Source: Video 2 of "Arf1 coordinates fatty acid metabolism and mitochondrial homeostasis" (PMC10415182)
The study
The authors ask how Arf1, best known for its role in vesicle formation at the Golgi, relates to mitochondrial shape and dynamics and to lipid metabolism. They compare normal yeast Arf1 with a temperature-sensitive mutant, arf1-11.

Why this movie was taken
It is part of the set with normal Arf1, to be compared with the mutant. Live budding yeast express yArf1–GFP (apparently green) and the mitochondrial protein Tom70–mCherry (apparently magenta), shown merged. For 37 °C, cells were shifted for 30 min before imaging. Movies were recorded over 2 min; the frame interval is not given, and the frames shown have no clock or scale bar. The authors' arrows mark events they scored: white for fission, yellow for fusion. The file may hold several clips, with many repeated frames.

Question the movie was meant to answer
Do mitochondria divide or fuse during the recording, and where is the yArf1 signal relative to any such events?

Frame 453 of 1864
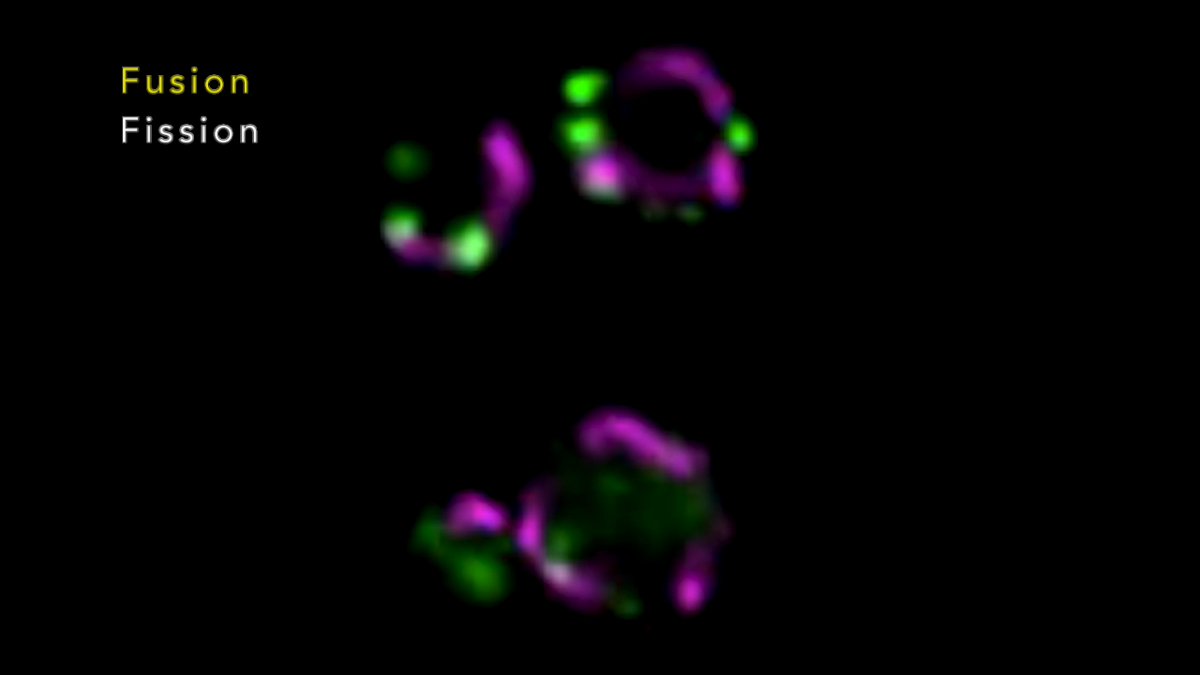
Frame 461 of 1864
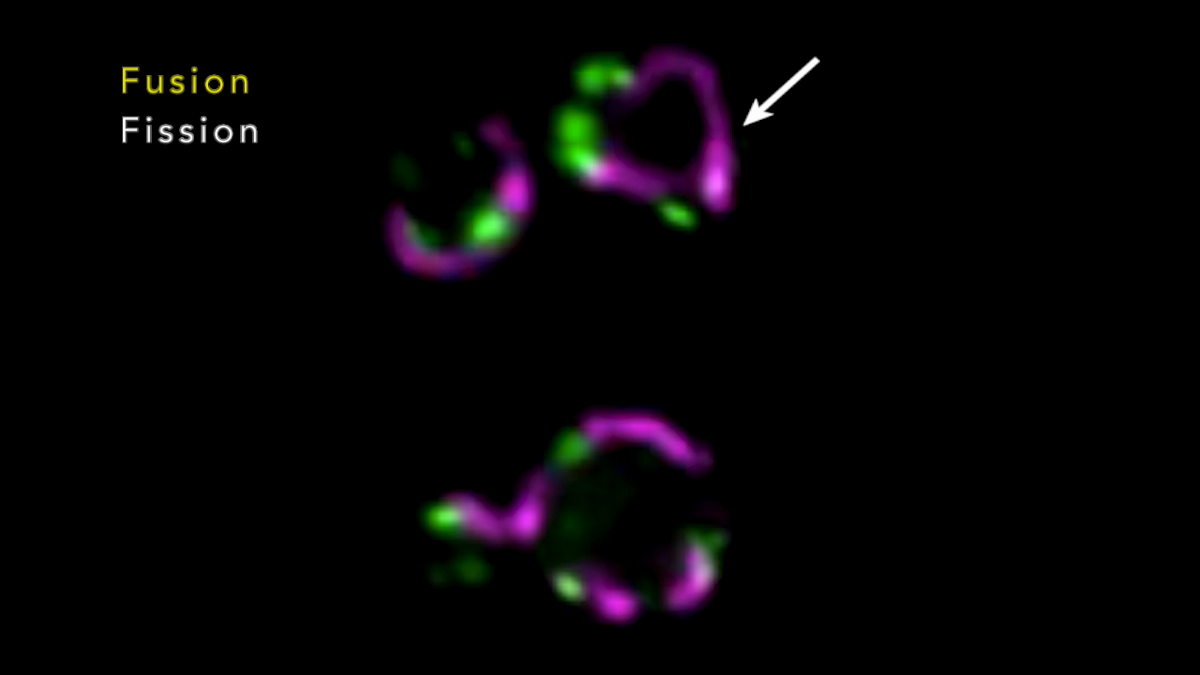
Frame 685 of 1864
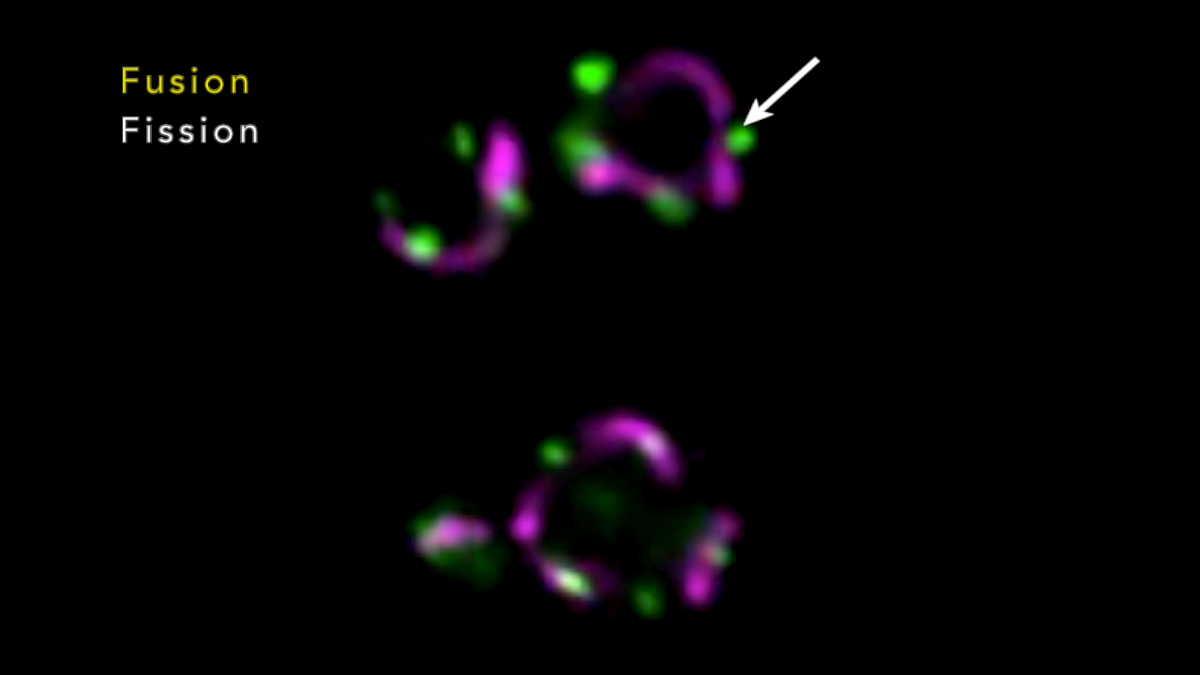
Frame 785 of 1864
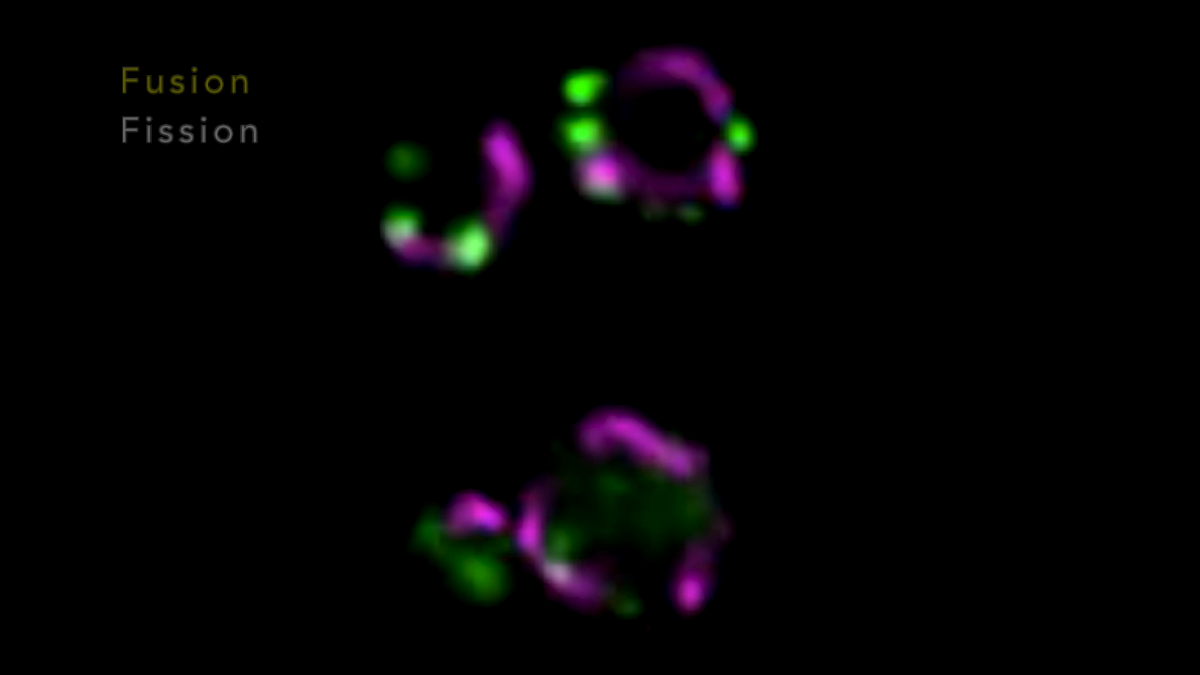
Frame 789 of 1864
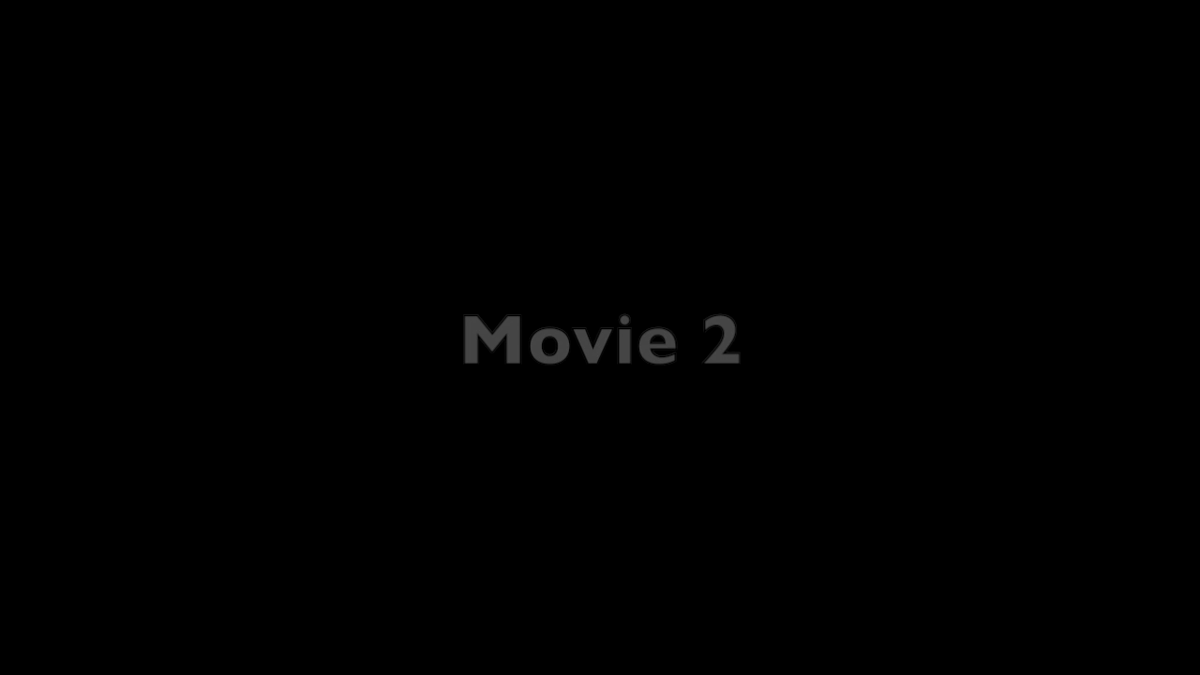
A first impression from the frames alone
A discrete yArf1 body travels along an intact tubule to the future division site, and the tubule thins after it arrives. Seen: no clear punctum is at the site at 461. A faint one appears beside the lower thick part by 494, is brighter by 544-595, and lies higher, at the arrow, by 645-685. Tom70 there is then thin and is nearly lost by 785, with the punctum still present. Inference: this looks more like a delivered organelle or vesicle than build-up from the cytosol. It could bring lipid or a contact that helps constriction, or it could be attracted to a site already chosen by the ER or Dnm1.

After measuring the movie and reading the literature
Arf1 spot reaches mitochondrial tubule before it divides
In one of four mitochondrial divisions checked in yeast, a spot of the protein Arf1 moves about a micrometre along a mitochondrion and stops where the tubule then thins and parts; the source paper already shows this division, and whether the spot helps cause it is untested.

Count first: one of four marked fissions shows this clearly. The tests that would decide cause, namely ER, Dnm1 and Golgi markers or acute loss of Arf1, cannot be run on this movie. The chance control I could run does not support a causal role.

What is seen in the one event is solid. A compact yArf1 spot appears beside the thick lower part of a looped mitochondrion, creeps upward, steps about 0.6 µm within three images and then rests. Total travel is about 1 µm on a scale re-estimated from the figure's bar. Stage drift is too small to explain it. The replay repeats the earlier images and counts once. The card says 37 °C.

Most thinning follows. Tom70 at the halt is 0.85-0.94 of the upper arc before and during arrival, 0.61 shortly after, then 0.38, and 0.15 at the end; nearby controls stay near 1. Yet a shallow minimum was often there while the spot was still about 40 px away, with a partial neck at frames 205-213. It partly recovered and lies at a thick-thin junction, so I call it suggestive that the site was already chosen.

The interpretation is half supported. The spot was compact before it reached the site, favouring a moving body over assembly there. But its signal rose five-fold on the way, so recruitment or entry into focus is mixed in, and some of its motion follows the mitochondrion's tip. Bringing lipid or helping constriction is untested.

Other evidence cuts against generality. In clip 3 a faint patch was near the site from the start, shifted perhaps 14 px, then brightened in place; in Video 1, GFP began beside both sites and in one clip moved away. A fifth to a third of tubule length lies near an Arf1 spot at any instant and 36-56% within half a minute. Cells lacking yArf1 still divide their mitochondria at only mildly lower rates, which the authors attribute to Arf2.

The source paper prints this same event as Fig. 1g and Extended Data Fig. 1C; its 67 and 75 s stills already show the spot below and then at the site. The passages I read do not discuss movement or order. In HeLa cells, Arf1-bearing Golgi vesicles are reported to join late, after Drp1, and how such vesicles reach the site is called unclear. What remains new is one measured track and its order: a known kind of event, modest interest.

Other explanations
Not mutually exclusive; percentages are judgement.
1. Chance neighbour (about 30%). 19-32% of tubule length is within 22 px (about 0.5 µm) of a GFP spot at any instant and 36-56% at some time in about 32 s. Tubule with a persistent neighbour lost Tom70 no more consistently: 11.2 v 10.8%, 13.7 v 4.5%, 0.0 v 4.8% in clips 1-3 (pixels not independent, tubules move). Against: the spot rests about 50 s at the exact gap.
2. Spot drawn to a site already chosen by ER, ERMES or Dnm1 (about 45%). For: shallow earlier dip; yeast ERMES marks constrictions that resolve in 15-60 s. Against: the dip is small, recovers at images 18-20 and 24-26, and lies at a thick-thin junction.
3. Spot rides on the moving mitochondrion (about 15%). For: the fast step coincides with a stretch of the stub; rho 0.67 with the lower tip. Against: the tip returns, the spot does not; rho with the upper edge is 0.18, p = 0.41.
4. Spot rises into focus (about 20%). For: steady brightening; I found no z sampling stated for the yeast movies. Against: 1 µm lateral displacement.
5. Tubule leaves focus, no true division (about 15%). Ends stay sharp, but out-of-plane continuity cannot be excluded.
6. Display, replay or unmixing artefact (under 3%). The gap is in the blue channel, where green adds about 5%.

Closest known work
Nearest, PMC8429648 (opened, passages): HeLa Golgi vesicles with Arf1 reach division sites late, after Drp1 and lysosomes. Same: Arf1 bodies recruited to a division site before scission, order scored. Differs: mammalian; here most visible thinning follows arrival in one yeast event.
PMC10095118 (opened, passages): Golgi PI4P vesicles and actin in mitochondrial division; tracks vesicles; says how vesicles reach the site is unclear. Cites Nagashima 2020 (Science), not opened.
PMC3654481 (opened, passages): yeast ER/ERMES marks constriction and division; no Arf1.
PMC10887169 (abstract only): GOLPH3 and fission.
PMC10415182 (source): same event as stills.
Left as new: the measured track and the arrival-then-thinning order in a single yeast event.

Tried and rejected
Replay as independent evidence: same images. Stage drift. Bleed-through or unmixing as the dip: blue channel used. Row-sum dip score: unreliable on a curved loop, replaced by sampling across the ridge. First contact fractions counted captions as spots; rerun masked. My first scale (18 nm/px) was wrong and is corrected with; the left upper-cell extent in a check sits at the caption mask edge, so only the lower cells were used. Tom70 near Video 1 arrow tips was too noisy to time fission.

